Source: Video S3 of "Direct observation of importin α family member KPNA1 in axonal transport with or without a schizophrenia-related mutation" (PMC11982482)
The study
The authors culture dorsal root ganglion (DRG) neurons from postnatal C57BL/6J mice, express fluorescently tagged importins in them, and use live imaging to study how these nuclear import factors behave inside axons.

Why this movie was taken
It is the representative photobleaching (FRAP) experiment. A live DRG neuron expresses KPNA1 fused to EGFP, so the signal reports where tagged KPNA1 is. A long stretch of axon, marked by the white rectangle, is bleached with full laser power and then filmed by confocal microscopy at 37 °C. The methods give a bleached length of 80-100 µm, 0.25 s intervals, 2.5 s of imaging before the bleach and 60 s after; the printed clock (min:sec) runs from 00:00 to 01:29. Single panel; scale bar 10 µm. The colours look like an intensity scale (dark blue low, white high), but the paper gives no key. Which end faces the cell body is not labelled.

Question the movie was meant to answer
After bleaching, does EGFP-KPNA1 signal change within the marked stretch of axon and, if so, where and how fast?

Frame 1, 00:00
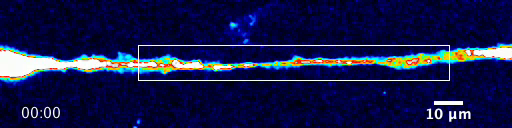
The system is one axon of a cultured mouse sensory neuron, filled with EGFP-tagged KPNA1. As an importin α, KPNA1 normally binds proteins carrying a nuclear localisation signal and, with importin β1, takes them through nuclear pores, where RanGTP releases them. In other work on sensory axons, importins also link cargo to dynein, so that injury signals can travel along microtubules to the distant nucleus. The experiment asks how axonal KPNA1 moves. Bleaching leaves the protein in place but dark, so any returning signal must be mostly unbleached KPNA1 entering from the flanks. Diffusion should refill both ends first and reach the middle late, sustained motor transport should favour one end or carry discrete particles inward, and tightly bound protein should barely recover.

The axon appears to be in its pre-bleach state: KPNA1 is continuous through the roughly 100 µm marked stretch and beyond both ends. Its signal is strongest in the thick flanking segments and weaker and patchy inside. Wider axon holds more cytoplasm, so this need not mean higher concentration, and the flanks are saturated. The brighter patches could be local KPNA1 accumulations or small varicosities; one still frame cannot show whether any are moving.

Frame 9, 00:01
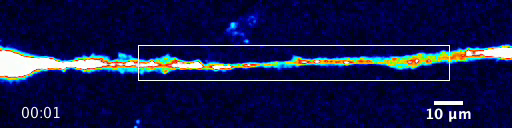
The axon is still in its unbleached baseline, and KPNA1 keeps nearly the same distribution: strong in the thick flanks, weaker and patchy through the marked stretch. The larger bright patches hold their positions over about a second, which suits local accumulations or wider bits of axon better than fast-moving cargo. The interval is short, however. A motor-driven particle at the 1-2 µm/s typical of fast axonal transport would shift only a micrometre or two, and slower movement would not show.

A steady pattern does not mean KPNA1 is immobile. Freely diffusing molecules can exchange constantly between neighbouring regions without changing the total signal, and only bleaching will expose that exchange. The total signal in the marked stretch slips by only about 5%, to a similar extent in both halves, so I would not read it as KPNA1 leaving one region; mild bleaching from imaging or focus drift could contribute.

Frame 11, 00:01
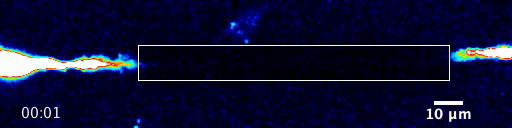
The bleach has now happened: across the whole marked stretch of axon, the EGFP on KPNA1 has gone dark, both in the continuous axonal pool and in the brighter patches. The protein is presumably still there, since only the fluorophore is destroyed. The flanks keep their position and shape, with no sign of retraction or swelling, so the gap is best read as unlabelled axon rather than a severed one.

The boundary already hints at mobility. KPNA1 signal has also fallen outside the rectangle at both ends, and about equally: by roughly three quarters next to the border, by a third some 6 µm out, and hardly at all beyond about 10 µm. A faint trace also lies just inside the thicker-flank edge. Probably bleached and unbleached molecules swapped across the borders during the bleach, as diffusion would predict, but stray laser light could dim the margins too.

This is the first post-bleach image, effectively time zero, so it cannot yet show whether recovery has begun. No bright particle lies within the darkened stretch.

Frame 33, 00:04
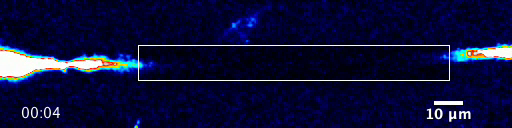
Unbleached KPNA1 has begun to move back into the darkened axon, and it enters from both ends. Within about 3 s a faint, graded signal reaches roughly 5 µm inside the thicker-flank border and about 3 µm inside the opposite one, while the middle stays dark. Much of the tagged KPNA1 is therefore mobile on a scale of seconds rather than tightly anchored.

Diffusion is the simplest explanation: molecules wander in from the full flanks while bleached ones wander out, giving fronts that fade inward. Fast motors could cover 3-6 µm in this time, so distance alone does not exclude them; the two-sided entry argues against purely one-way transport. Slightly stronger entry at the thicker flank could simply reflect its larger supply of KPNA1. Faint specks ahead of that front do not persist along a track, so I would not call them transported particles.

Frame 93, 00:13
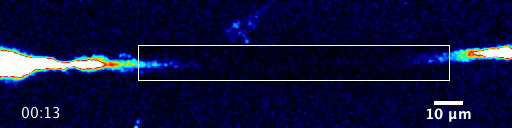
Unbleached KPNA1 keeps spreading into the axon from both flanks. In about 9 s its faint leading edge has moved from roughly 5 to 15-20 µm inside the thicker-flank border, and from about 3 to 10-14 µm at the other. The tagged pool thickens behind both edges and fades smoothly inward, and the dimmed margin outside the thicker-flank border is partly refilling too. The middle of the stretch remains dark.

This fits diffusion through continuous cytoplasm, with the tens of micrometres to the centre not yet crossed. The thicker-flank edge advances at an average of about 1-1.7 µm/s, within the range of fast motors, so speed alone still cannot separate the two. The graded, two-ended profile favours diffusion, probably with a coefficient of several µm²/s. Small specks near the thicker-flank front change position irregularly, without a track I can follow, so they look more like sparse signal and noise than dynein cargo.

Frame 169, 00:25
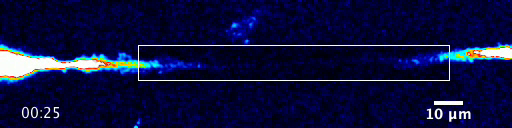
Unbleached KPNA1 is still spreading inward from both flanks, but its leading edges are slowing. Over about 12 s the faint limit of tagged protein moves from 15-20 to roughly 25 µm inside the thicker-flank border, and from about 10-14 to nearly 20 µm at the other end. That averages about 0.4-0.8 µm/s, compared with 1-1.7 µm/s at the thicker flank earlier. Diffusion predicts this: doubling the time since the bleach should carry a front only about 1.4 times as far, whereas steady motor transport would keep its pace. At the thicker-flank end the edge has also reached the place, 20-22 µm inside, where the axon narrowed before bleaching, so a thinner axon may dim the edge there. The limit is where signal rises above noise, so these distances are approximate.

KPNA1 also builds up just inside both borders, more than farther in, and the centre remains dark. Small bright spots in the opposite end appear and fade without a followable inward track. The cytoplasmic pool thus probably dominates recovery, though a small motor-carried fraction could be hidden beneath it.

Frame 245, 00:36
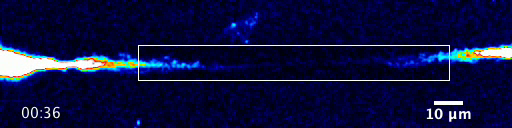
Unbleached KPNA1 is now filling in behind its leading edges more than it is advancing. From the thicker flank, the pool within the first 20 µm or so becomes denser and nearly continuous, and a very thin, faint trace now reaches about 35 µm. From the other end, the signal strengthens and its limit moves from nearly 20 to about 22-25 µm, close to what diffusion predicts. The thicker-flank trace is slightly ahead of that prediction, so it does not confirm the slowing I noted earlier, but it lies near the noise.

The denser signal from the thicker flank ends abruptly about 21 µm inside and stays there for several seconds. A motor-driven front would move on, so this step probably reflects a thinner or less focused piece of axon, or video compression. The clumps behind it rearrange without sustained inward tracks. The centre remains largely dark, as expected for diffusion across some 50 µm.

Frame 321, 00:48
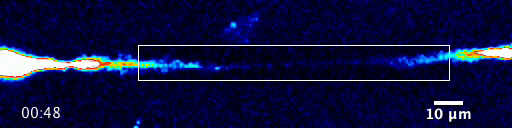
Unbleached KPNA1 keeps thickening the refilled ends of the axon while its leading edges advance only slowly. At the thicker-flank end, the pool in the first 20 µm becomes denser. Beyond it, a thin, broken trace now reaches about 40 µm, near the noise and close to the roughly 15% gain diffusion predicts for this interval. From the other end, tagged protein fills in more evenly over the first 20 µm, with faint hints to about 30 µm. The first molecules are also reaching the centre: single frames show only specks, but over a few seconds they add up to a faint line along the axon, at roughly 2% of the pre-bleach signal.

The dense signal still stops about 21 µm inside after another 12 s, just where the axon narrowed before bleaching, so this is probably a change in calibre rather than a moving front. Beyond this step, a small spot of KPNA1 26-27 µm inside flickers from frame to frame but grows by about half over the interval. It makes no net inward progress, so it is probably a small varicosity or local binding site filling from the passing pool; a paused carrier remains possible.

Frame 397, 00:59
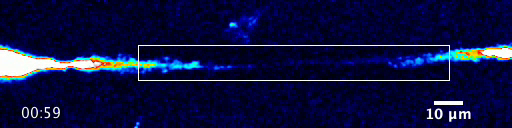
Unbleached KPNA1 is still entering the axon from both flanks and filling it at every depth. Over these 11 s the signal gains about a seventh in the first 20 µm from the thicker flank, a tenth at the opposite end, and a third or more in the thinner axon beyond both. The edges move little, as diffusion predicts only about 10% further spread. Very faint, broken signal now lines the axon's path through the middle, and over successive frames it strengthens to roughly 3% of the pre-bleach level while the background beside the axon stays constant. Tagged molecules are therefore arriving in the centre, although any single frame is barely above noise.

The denser signal from the thicker flank still stops about 21 µm inside, and at the opposite end it drops sharply at a similar depth; the axon narrowed at both places before bleaching. The spot near 27 µm flickers but is about 40% brighter than at 00:48 and has not moved, which favours a small varicosity or binding site over a travelling carrier. Clumps at the opposite end reshuffle without steady inward movement.

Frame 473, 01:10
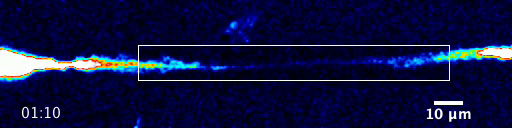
Unbleached KPNA1 now joins across the bleached axon: the two refilled ends are linked by a very thin, faint line through the middle. The line comes and goes in single frames, but over several frames it is continuous and stronger than at 00:59, at roughly 4% of the pre-bleach signal. The thinner axon on either side of the centre has gained more. For a uniform axon and a diffusion coefficient of about 3-7 µm²/s, only about 1-9% of the central signal should have returned by now, so a dim middle does not require a large bound fraction.

The denser pools rise a little further and still drop off about 21 µm inside each border. Faint beads now lie several micrometres beyond this step at the opposite end, but they appear only intermittently, and the clumps behind them rearrange without a shared direction. The spot near 27 µm keeps brightening in place. Sustained directed transport is therefore not evident, although sparse or dim carriers could be missed.

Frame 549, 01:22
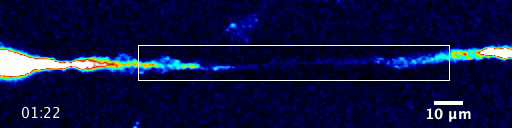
Unbleached KPNA1 is still diffusing into the axon, and the gain is small but real. Over these 12 s both dense ends rise by about 5-7%, the thinner axon beyond them by about 15-20%, and the middle to roughly 5% of its pre-bleach signal. The fronts should extend by only about 8%, so single frames look almost unchanged, but recovery has not reached a plateau. The faint link through the middle breaks up and returns from frame to frame while strengthening overall.

As the bleached stretch gains KPNA1, the opposite flank loses it: 7-12 µm outside that border the signal is now clearly lower than at 00:59, as expected if this flank supplies the stretch and takes bleached molecules in exchange, although focus drift could add to it. The pools still drop off about 21 µm inside each border. The spot near 27 µm inside the thicker-flank border keeps brightening without moving, which suits exchange through a continuous pool, perhaps with local binding or a varicosity; sustained cargo movement is still not evident, though faint carriers could be missed.

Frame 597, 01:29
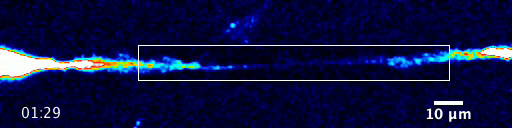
Unbleached KPNA1 is still creeping into the axon over these last 7 s. The dense ends gain a further 5-7% and the thinner axon just beyond the thicker-flank step somewhat more, while the middle holds at about 5% of its pre-bleach signal, too short a wait to tell a pause from slow arrival. The dense pools still end about 21 µm inside each border. At the opposite end, the innermost clump shifts between ring-like and filled shapes and ends slightly brighter, without inward progress. A dimmer core about 17 µm inside keeps its place, so a fixed organelle or vacuole that excludes KPNA1 is possible, but the signal is weak and no hole was obvious before bleaching.

Over the whole movie, tagged KPNA1 re-enters from both flanks within seconds and reaches about a third to two fifths of its pre-bleach signal in the outer 20 µm of each end, but only about 5% in the centre. Diffusion of a mobile cytoplasmic pool explains this best. The dim centre need not mean bound protein, because it lies over 50 µm from either source. Slow or sparse dynein-linked transport remains possible, but no sustained directed movement was visible.

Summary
KPNA1 is an importin α that carries nuclear-localisation-signal cargo with importin β1; in other work, dynein carries importin-mediated injury signals along axons [PMC2718615]. Here EGFP-KPNA1 filled a sensory axon, unevenly but continuously (00:00). The bleach, visible just after 00:01, darkened about 107 µm without apparent damage to the axon. By 00:04 unbleached KPNA1 had re-entered from both ends, about 5 and 3 µm deep. By 00:13 the faint edges lay 15-20 and 10-14 µm inside; by 00:25, about 25 and 20 µm. From 00:36 the ends filled in more than the edges advanced. From about 00:48 a faint line, clear only over several frames, crossed the middle and strengthened until about 01:22. Recovery was slow but still under way at 01:29. Graded, two-ended, slowing entry is best explained by a mobile cytoplasmic pool diffusing through the axon, with bleached molecules presumably leaving as unbleached ones arrive.

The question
Yes: KPNA1 signal returns, first at both borders within about 3 s (00:04), then progressively deeper. By 01:29 the displayed signal is about 35-40% of its pre-bleach level in the outer 20 µm of each end, 10-20% in the thinner axon beyond, about 5% in the centre, and about 25% over the whole stretch. These are approximate, because the colour scale has no key and the brightest parts were saturated before bleaching. Simple diffusion fits most of the stretch with roughly 3-7 µm²/s, though fits to single segments range from 1 to 10 or more; the clock also implies 0.3 s per image rather than the stated 0.25 s. No plateau is reached, so a bound fraction cannot be measured. No sustained directed movement was seen, but this does not exclude motors. In the paper's other movies, mCherry-KPNA1 granules travel along axons in both directions and stay almost still in an axon given a dynein inhibitor, while EGFP-KPNA1 in another axon looks smooth, without visible moving granules. A granule-borne fraction could thus be hidden by the bright diffuse pool or poorly reported by this tag.

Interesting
1. The refilled pools end about 21 µm inside each border, where the axon already narrowed before bleaching (00:00). Relative to the pre-bleach signal, recovery falls only gradually across the thicker-flank step, so calibre probably sets how much signal is visible rather than acting as a barrier; moderately confident. Test with a co-expressed inert fluorophore and a membrane marker.

2. The saturated core of both flanks recedes between 00:04 and 01:29 while the interior fills; 7-12 µm outside the opposite border the signal falls by nearly 40%. Nearby fluorescent debris stays steady after the first several seconds, so imaging alone is unlikely to have bleached the flanks. They probably give up KPNA1 to the bleached stretch; fairly confident, though focus drift could add. Test with unsaturated recordings and an unbleached control axon.

3. The spot 26-27 µm inside the thicker flank refills steadily, without moving, where a bright patch stood before bleaching. This suggests a fixed varicosity or local KPNA1 binding site; moderate confidence that it is fixed, low as to which. Test by bleaching the patch alone, comparing free EGFP and cargo- or importin β1-binding mutants, and labelling organelles.

